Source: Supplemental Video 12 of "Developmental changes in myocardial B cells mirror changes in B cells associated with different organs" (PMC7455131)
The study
The authors examine B cells in the mouse heart and other organs, from embryo to adult, using flow cytometry, tissue staining, live imaging and single-cell RNA sequencing.

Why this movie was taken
It is one of three intravital two-photon movies of the lung of living adult CD19-tdTomato reporter mice (CD19-Cre crossed to Rosa-tdTomato), with no injury or treatment mentioned. B cells are shown in green and blood vessels in red, labelled by intravenous injection (fluorescent dextran according to the legend, 655-nm Q-dots according to the Methods). The legend gives blue as DAPI; the Methods do not describe DAPI for live imaging. Single panel, a 3D view of a z-stack; the Methods give 21 planes 2.5 µm apart, each about 220–240 µm across, averaged to match the ventilator and limit movement artifacts. The printed clock runs from 0:00:00 to 0:10:32.9 over 32 frames, about 20 s apart. Scale bar 30 µm.

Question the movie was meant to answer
Where are B cells relative to the blood vessels in the living lung, and how, if at all, do they move over time?

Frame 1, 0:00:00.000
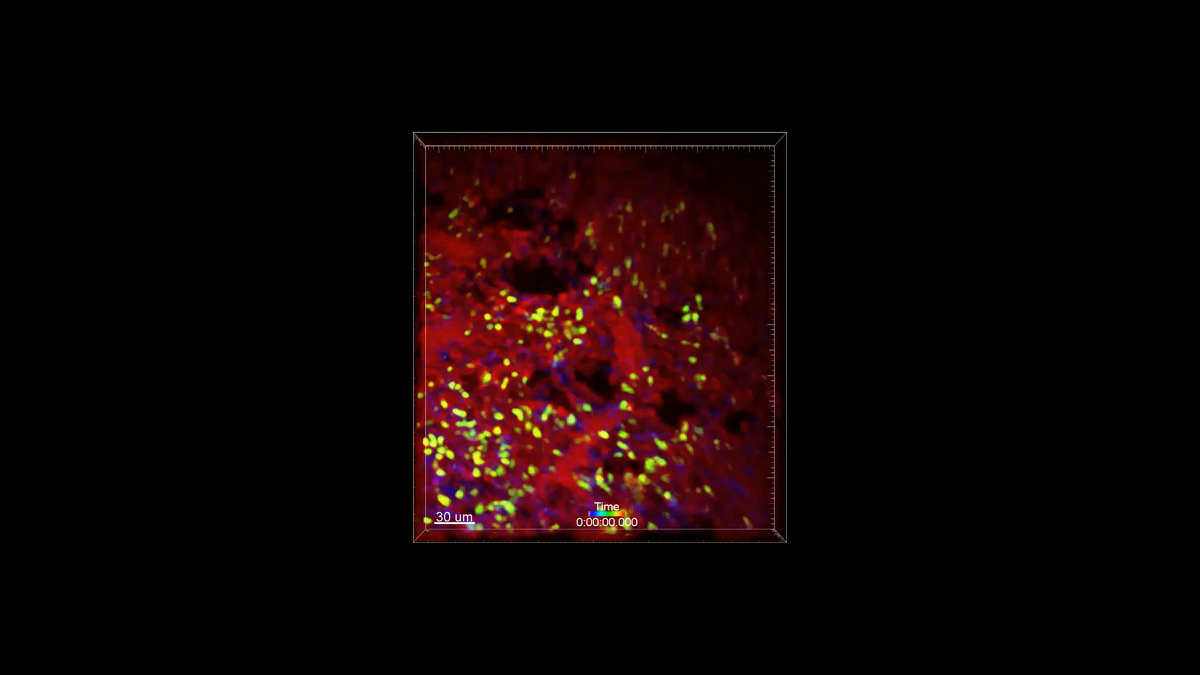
The lung's alveoli are wrapped in a dense capillary mesh, fed and drained by wider vessels, and this mesh holds the B cells in question. The vascular label fills a hazy network around unlabelled gaps, the largest with a dark core about 40 by 20 µm and dim margins that stretch it further, probably alveolar air spaces. It brightens in trunks some 20 µm wide, probably small arterioles or venules. tdTomato marks cells of the CD19 lineage, essentially B cells.

Mouse lung capillaries are under 5 µm wide, so neutrophils must deform to pass, and many pause there as a marginated pool (PMC12126238); B cells may meet the same obstacle. The time series asks whether these B cells flow, crawl or stay put.

At the start, B cells are already abundant without any stated injury. Most are compact bodies about 5–9 µm long, some elongated as if squeezed into a capillary or crawling. They lie mainly in the capillary-rich walls, singly and in loose clusters, and are sparse over the wide trunks, where fast-flowing cells would escape slow, averaged imaging. Their apparent thinning toward the dimmer side may partly reflect weaker signal.

Overlap with the vascular label says little about position. A cell inside a vessel should displace plasma label, yet the label channel reads nearly twice as bright at B cells as beside them, so tdTomato probably spills into it. A projection also cannot exclude interstitial cells. The third signal, nominally DAPI, could instead include collagen second harmonic.

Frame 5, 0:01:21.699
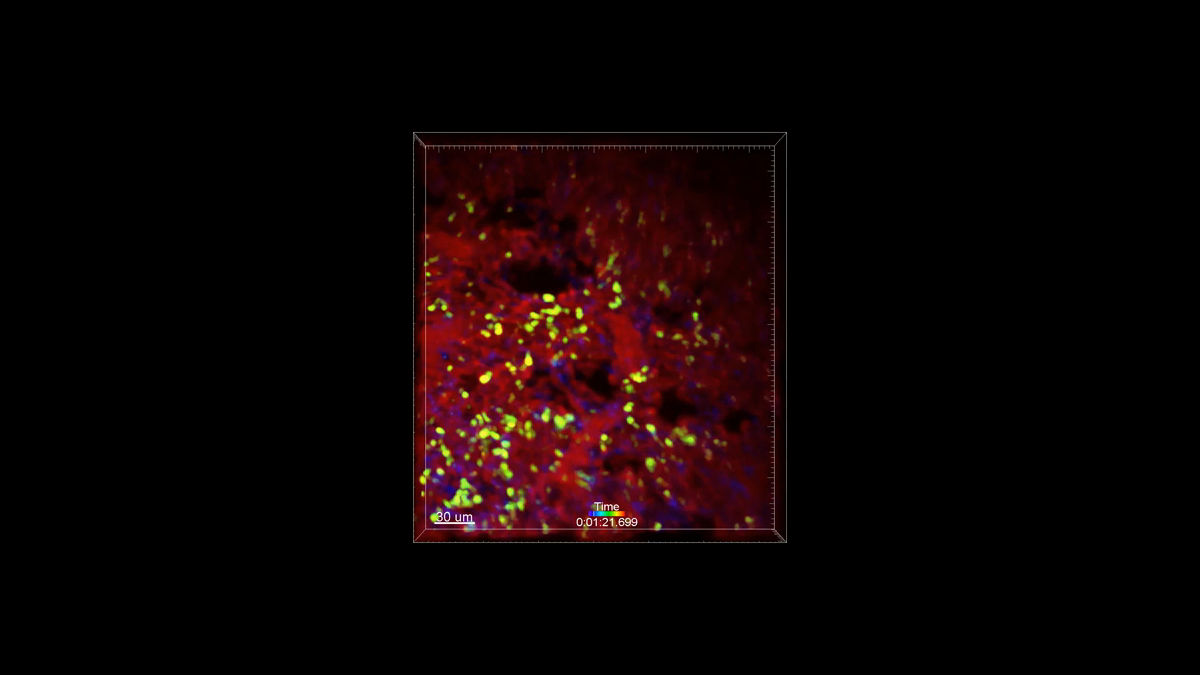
The lung's capillaries both pass and hold B cells. Over each 20 s step about half of the bright B cells still lie within 3 µm of an earlier position, where chance would give about a tenth. The other half have no such predecessor although the air spaces and trunks hold their places, so tissue movement cannot explain the exchange. B cells crawling in tissue typically cover only a few micrometres in that time, so blood flow is probably carrying the exchanged cells, which strengthens the case for an intravascular position.

The exchanged cells still appear compact, so each probably halts for seconds, perhaps wedged in a narrow segment or briefly adherent. Others hold for the whole 80 s: a bright body beside the small air space at left keeps its site while its outline changes, and two small round cells nearby stay on their spots within a micrometre or two.

Pile-ups form as well. Below the central air space, next to the lower trunk, a group grows from 0:00:20 and covers about 25 µm at 0:01:01, then a compact core about 15 µm long remains. A cluster about 20–25 µm across appears near the lower-left edge only in the last step, probably a transient pile-up in slow capillaries.

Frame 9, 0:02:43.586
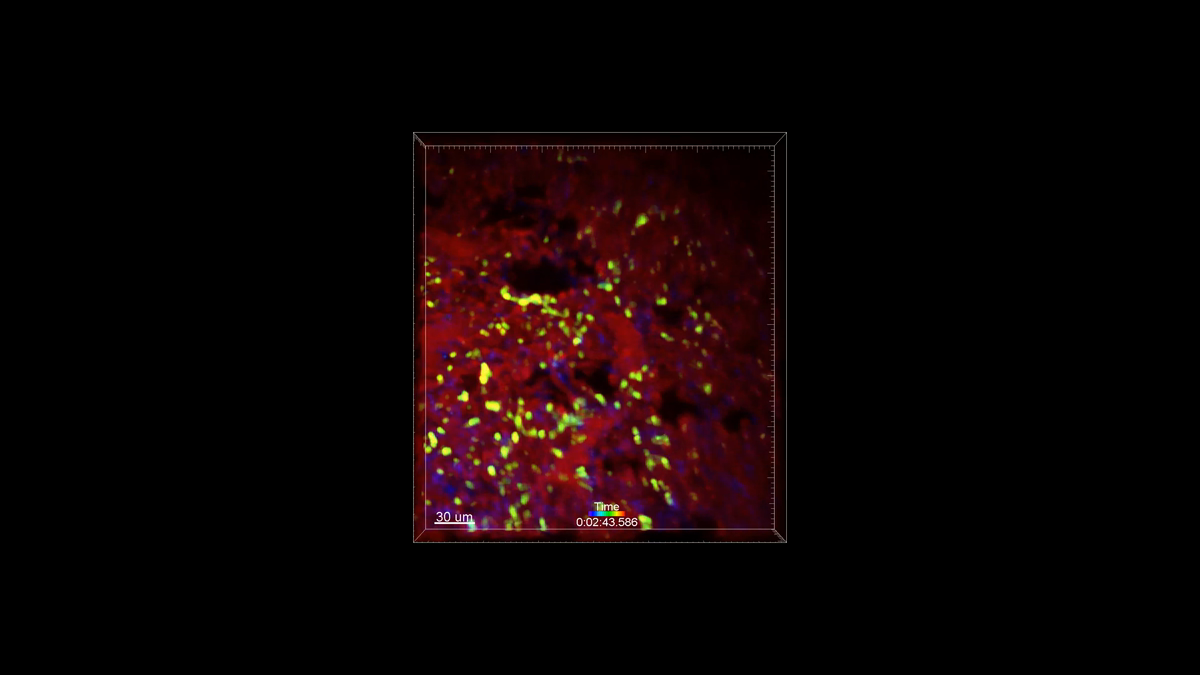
The capillary bed keeps exchanging about half of its B cells per step while a sizeable minority stays fixed, so there seem to be two modes: brief transit stops and longer arrest. The crowded cluster at the lower-left edge shrinks to a few bodies within 20 to 40 s and is then gone, probably a transient pile-up cleared by flow. The pile-up below the central air space lasts much longer: it is still a compact mass 15–20 µm long at 0:02:23 and only starts to spread out at 0:02:43. In the last 20 s, a string of B cells some 40 µm long lines the lower wall of the large upper air space, probably queued in one or more capillaries curving around it.

Several small B cells hold position to within a micrometre or two for about 80 s, as two of them have since the start, with no sign of crawling; they may be adherent, wedged or interstitial. The bright cell beside the small air space at left has held its site for about 1 min 40 s, then gives way by 0:02:03, and a larger elongated body fills the site at 0:02:43.

A dim elongated pair beside the lower trunk stays fixed and carries the third signal too, so it could be autofluorescent cells or matrix rather than B cells. Brighter bodies appear on it at 0:01:42 and 0:02:43, probably B cells stopping there.

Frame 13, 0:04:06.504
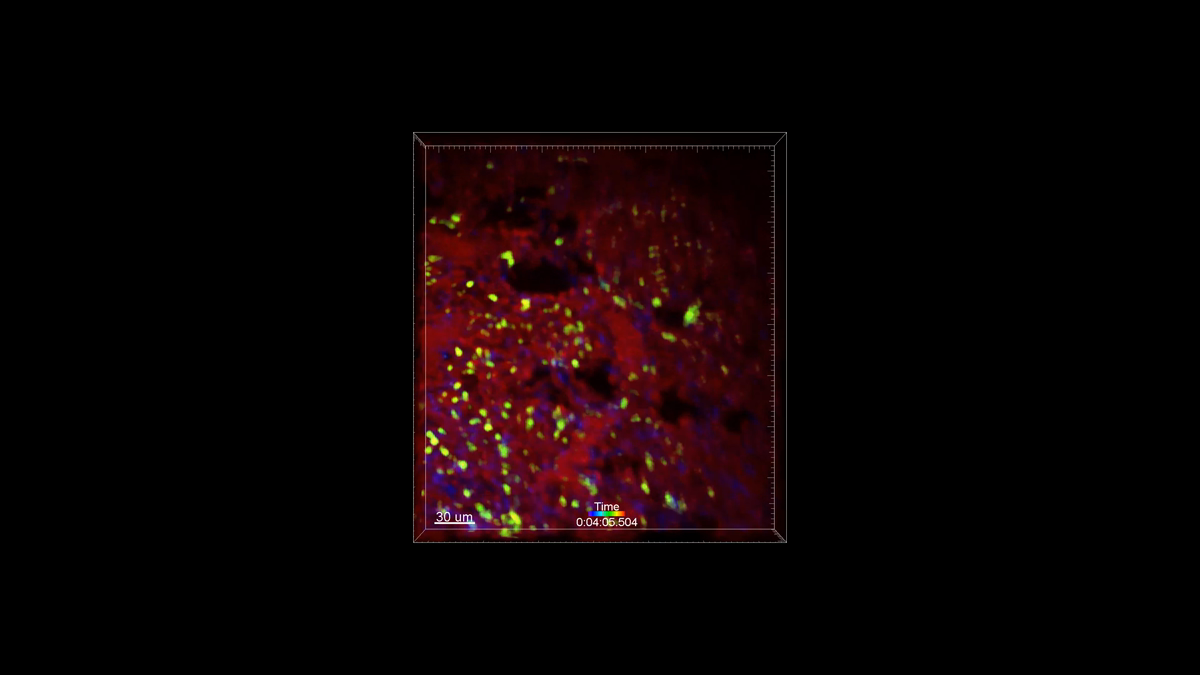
The capillary bed releases more B cells than it catches over these 80 s: the number of bright B cells falls by about a fifth and the area they cover by more than a quarter. The air spaces and trunks stay put and the third signal keeps its pattern, so a jump to another depth is unlikely; fewer arrivals or easier passage probably explain it.

Sites that had held B cells let go. The queue under the large upper air space has mostly dispersed within 20 s. Beside the small air space at left, an elongated clump resolves into two rounded bodies, then one, and is gone after about a minute, as if its cells were freed one by one; the site is still empty at 0:04:05. The pile-up below the central air space is down to one or two small bodies from 0:03:04. A rounded body on the dim pair beside the lower trunk also leaves by 0:03:44 while the pair remains, so a B cell probably stopped over a fixed structure there.

Elsewhere, trapping goes on. B cells gather above the upper-left trunk, form a group some 20 µm across within 40 s, then loosen into a short row. A new clump about 20 µm long appears beside a small air space on the right in the last step. Local changes in capillary flow or resistance probably drive this, though adhesion could contribute; no continuous crawling paths are evident.

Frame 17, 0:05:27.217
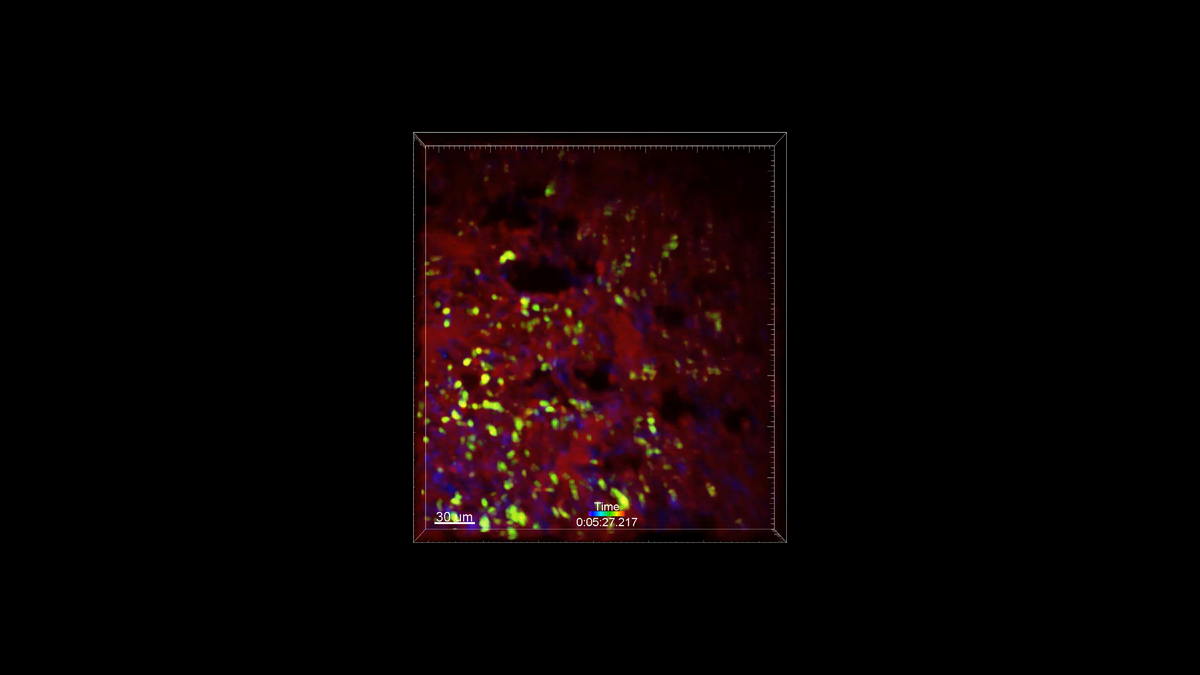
Capillary segments keep loading and unloading B cells, and the cells now trace the vessel layout more clearly. Their coverage reaches its lowest so far at 0:04:46, little over half of that at the start, and then begins to rise. At 0:04:25 they form an arc about 35–40 µm long around the small air space at left, which rearranges within 20 s. A branched clump appears at 0:05:06 and is gone by the next step, when a row about 30 µm long forms nearby. These shapes suggest cells queuing single file and at capillary forks; the row's longest unbroken stretch is probably several cells in contact rather than one stretched cell.

Release is equally quick for the clump beside the small air space on the right, which disperses within 20 s. Other sites hold. The spot beside the small air space at left, emptied before, is filled again by 0:04:46 and stays filled. At the tissue's lower edge a pile-up about 20 µm long has formed by 0:04:46 and persists to 0:05:27. B cells at the upper-left corner of the large air space occupy their site for all 80 s while the group's outline changes. That could mean prolonged arrest or steady replacement, as 20 s sampling cannot separate them.

A brief bright spot of vascular label under this air space is probably a passing dye aggregate or label-laden cell; it shows no leak.

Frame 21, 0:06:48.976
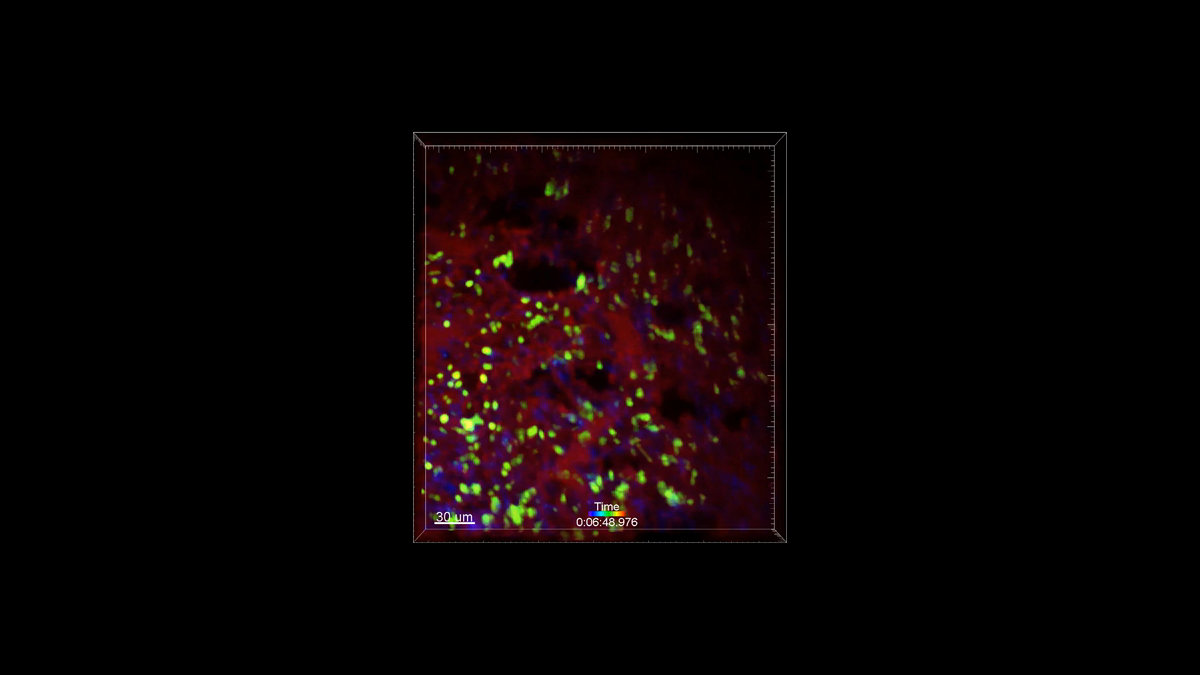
The capillary bed refills with B cells: the bright ones rise by about 40% to a peak at 0:06:28, then ease slightly, on the dimmer side as well. This restores roughly the number seen at the start after the earlier thinning, so arrivals briefly outpace departures, and I would not call it recruitment. The third signal keeps its pattern through the abrupt first step, so a large change of depth is unlikely, though a small one cannot be excluded.

Much of the gain is in pile-ups, which grow by addition. The one at the lower edge widens to about 30 µm, and another stands beside the lower trunk until the last frame. At left, a compact body at 0:05:47 becomes a branched clump about 20 µm across by 0:06:28 and remains 20 s later. Right of the central air space, a clump forms at 0:06:08 and has largely dispersed by 0:06:48. Clearance therefore varies between segments, probably with local flow and how tightly the cells are wedged or adhered.

Some cells stay longer. From 0:05:47, B cells hold sites beside the large air space's right end and at the central space's upper rim. The latter shifts about 5 µm in the first 40 s and then stops. Tissue drift over that time is well under a micrometre, so if it is one cell it crawled or was pushed along a capillary. The large air space's upper-left corner stays occupied throughout, though individual cells may still be replaced.

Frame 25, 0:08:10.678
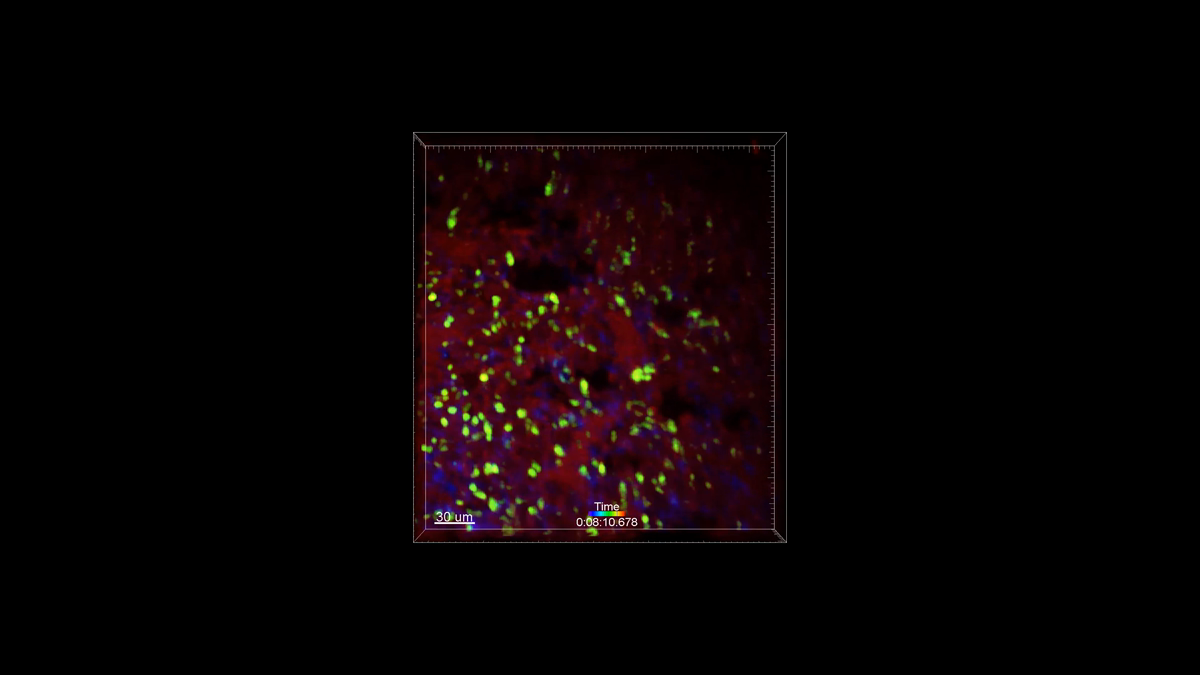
The lung's capillary bed keeps swapping most of its B cells, but it holds some in place for a minute or more, and these holds can end abruptly. One B cell beside the small air space at left stays within about a micrometre for all 80 s. Another appears at the left margin of the central air space by 0:07:09 and remains for the next minute, lengthening slightly without crawling away. The cell on that space's upper rim lasts until 0:07:50, about two minutes in all, then is gone, favouring reversible wedging or adhesion over permanent residence.

Beside the lower trunk, one site looks occupied until 0:07:29, empty at 0:07:50 and filled again at 0:08:10, so the vessel segment itself probably promotes stopping.

Pile-ups still turn over: the branched clump at left breaks up within about a minute, while one about 16 µm across forms right of the central air space and persists 20 s later. The earlier apparent rise has not continued, further weakening recruitment as its explanation.

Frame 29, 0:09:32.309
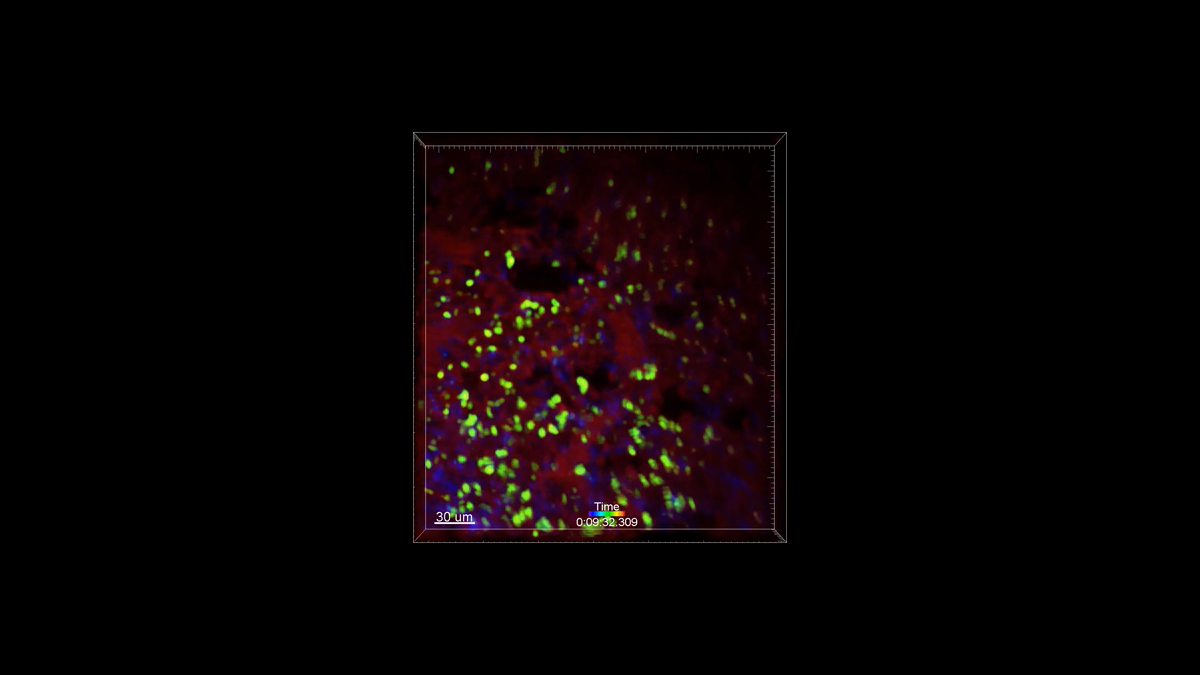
The lung's capillary bed exchanges B cells hardest in the first step here: between 0:08:10 and 0:08:31 only about a quarter of the bright cells keep their spots, against nearly two-fifths in a typical step, while the tissue itself stays put. A few retention sites still hold cells or refill through the whole 80 s. The left margin of the central air space shows how: its elongated body grows to about 20 µm with a thin tail by 0:08:51, resolves into two bodies about 12 µm apart at 0:09:11, and is one body again by 0:09:32. This looks more like cells queuing and separating in a narrow segment than one cell crawling.

The spot beside the small air space at left has now been filled in every frame since 0:04:46, nearly five minutes, though the elongated body there at 0:09:11 leaves brief contact or replacement possible. The pile-up right of the central air space also persists, thinning to two bodies at 0:09:11 and regrouping by 0:09:32.

B cells become denser in the lower capillary bed from 0:08:31 to a peak at 0:09:11, with new clumps forming and shifting there. Since single segments still turn over within 20 s, this is probably another swing in flow or trapping, although depth sampling could contribute. It is not evidence of lasting recruitment.

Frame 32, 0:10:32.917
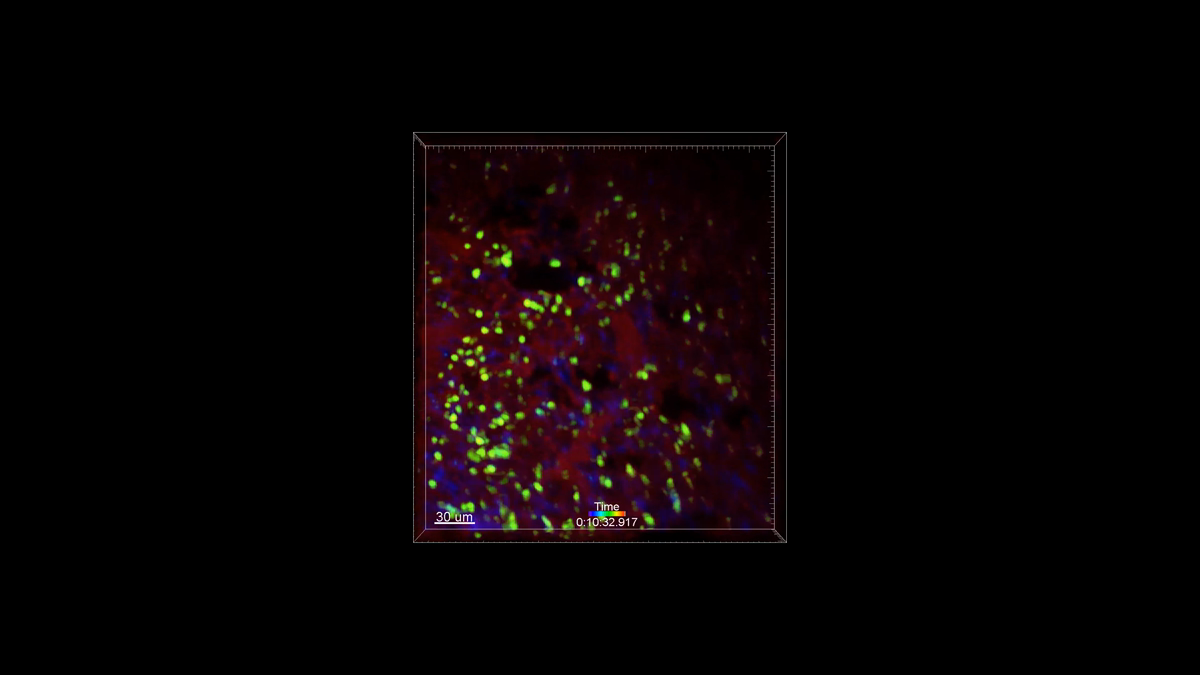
The capillary bed keeps exchanging more than half of its B cells per step to the end, while fixed sites hold or refill. Along the central air space's left margin, the elongated body extends into a bent chain about 20 µm long by 0:09:52, is one small body by 0:10:12 and remains so, fitting queuing and release. The pile-up to its right shrinks to a few bodies.

The spot beside the small air space at left stays filled as neighbours come and go, so it has been occupied in every frame for almost six minutes, since 0:04:46. One small round body just above and to its left has not moved more than a micrometre or two since the movie began, which fits firm arrest or an interstitial position better than wedging in a flowing capillary. At lower left, one or two cells keep their site throughout, and in the last 20 s a loose clump roughly 25–35 µm across gathers around it, so an arrested cell may obstruct followers.

The lower bed looks sparser again, supporting a passing swing. Overall, B cells probably lie mainly within capillaries, stopping and moving on with flow; sustained crawling is not evident, though 20 s sampling could miss brief crawling.

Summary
The lung's capillary mesh slows white cells by its narrowness and probably by adhesion, so many B cells pause there, in a lung with no stated injury. From 0:00:00, compact tdTomato-positive cells crowd the capillary-rich walls between alveolar air spaces and are sparse over the wide trunks. Over a typical 20 s step nearly two-fifths of the bright cells are still within 2 µm of an earlier position (about 4% by chance); the rest cannot be matched although the tissue holds its place, so blood flow probably carries them between brief stops.

Local pile-ups form and clear: a string about 40 µm long lines the large upper air space at 0:02:43 and has mostly dispersed 20 s later, whereas pile-ups below the central air space and at the lower edge last about two minutes. Bright B cells thin by about a third to 0:04:46, return to near their starting number by 0:06:28, and swing again later in the lower bed. These are probably swings in flow, trapping or sampled depth rather than recruitment.

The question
The movie answers partly. B cells lie mainly in capillary-rich walls throughout. Most are probably inside capillaries, because they exchange too fast for typical crawling and form rows and forks (0:02:43, 0:04:25, 0:05:06). Overlap with the vascular label is weak evidence: the excess signal at B cells falls little while the label itself halves, so it is probably tdTomato spilling into that channel. The projection cannot exclude interstitial cells.

They move in two modes: brief stops followed by release, and arrest lasting a minute or more. About a quarter of bright-cell sightings belong to runs of four or more frames on one spot, against 7% when the frame order is shuffled. The spot beside the small air space at left empties by 0:03:44, refills by 0:04:46 and stays filled to the end. Successive positions show no excess of 2–6 µm steps, so sustained crawling is not evident; one body at the central air space's upper rim, shifting about 5 µm in 40 s, is the best candidate. In a companion movie of another lung region taken every 0.4 s, roughly two-thirds of B cells keep their spots for 19 s, so long stops are not a product of sparse sampling. Sampling every 20 s cannot give flow speeds or exclude brief crawling or replacement here.

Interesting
1. Certain capillary sites repeatedly stop B cells. A spot beside the lower trunk fills and empties several times, and the wall right of the central air space is rarely without cells. This could mean narrow segments or local adhesion molecules; natural killer cells are held in lung vessels by the integrins LFA-1 and VLA-4 (PMC12559431). I am fairly confident of the refilling, not of its cause. Faster imaging with integrin blockade, alongside capillary diameter measurements, could separate these.

2. B cells stop and leave in groups, and a clump forms around an already occupied site at 0:10:32. One stalled cell may obstruct followers, or a local flow drop may stop all of them. Confidence is moderate to low. Tracking labelled red cells in the same segments would test it.

3. The vascular label fades steadily from the start to about half while the air spaces darken with it, so B-cell stops bring no evident leak into them. The fading is probably label clearance or bleaching; interstitial leak is untested. A fresh tracer dose, with lavage afterwards, would check barrier integrity.

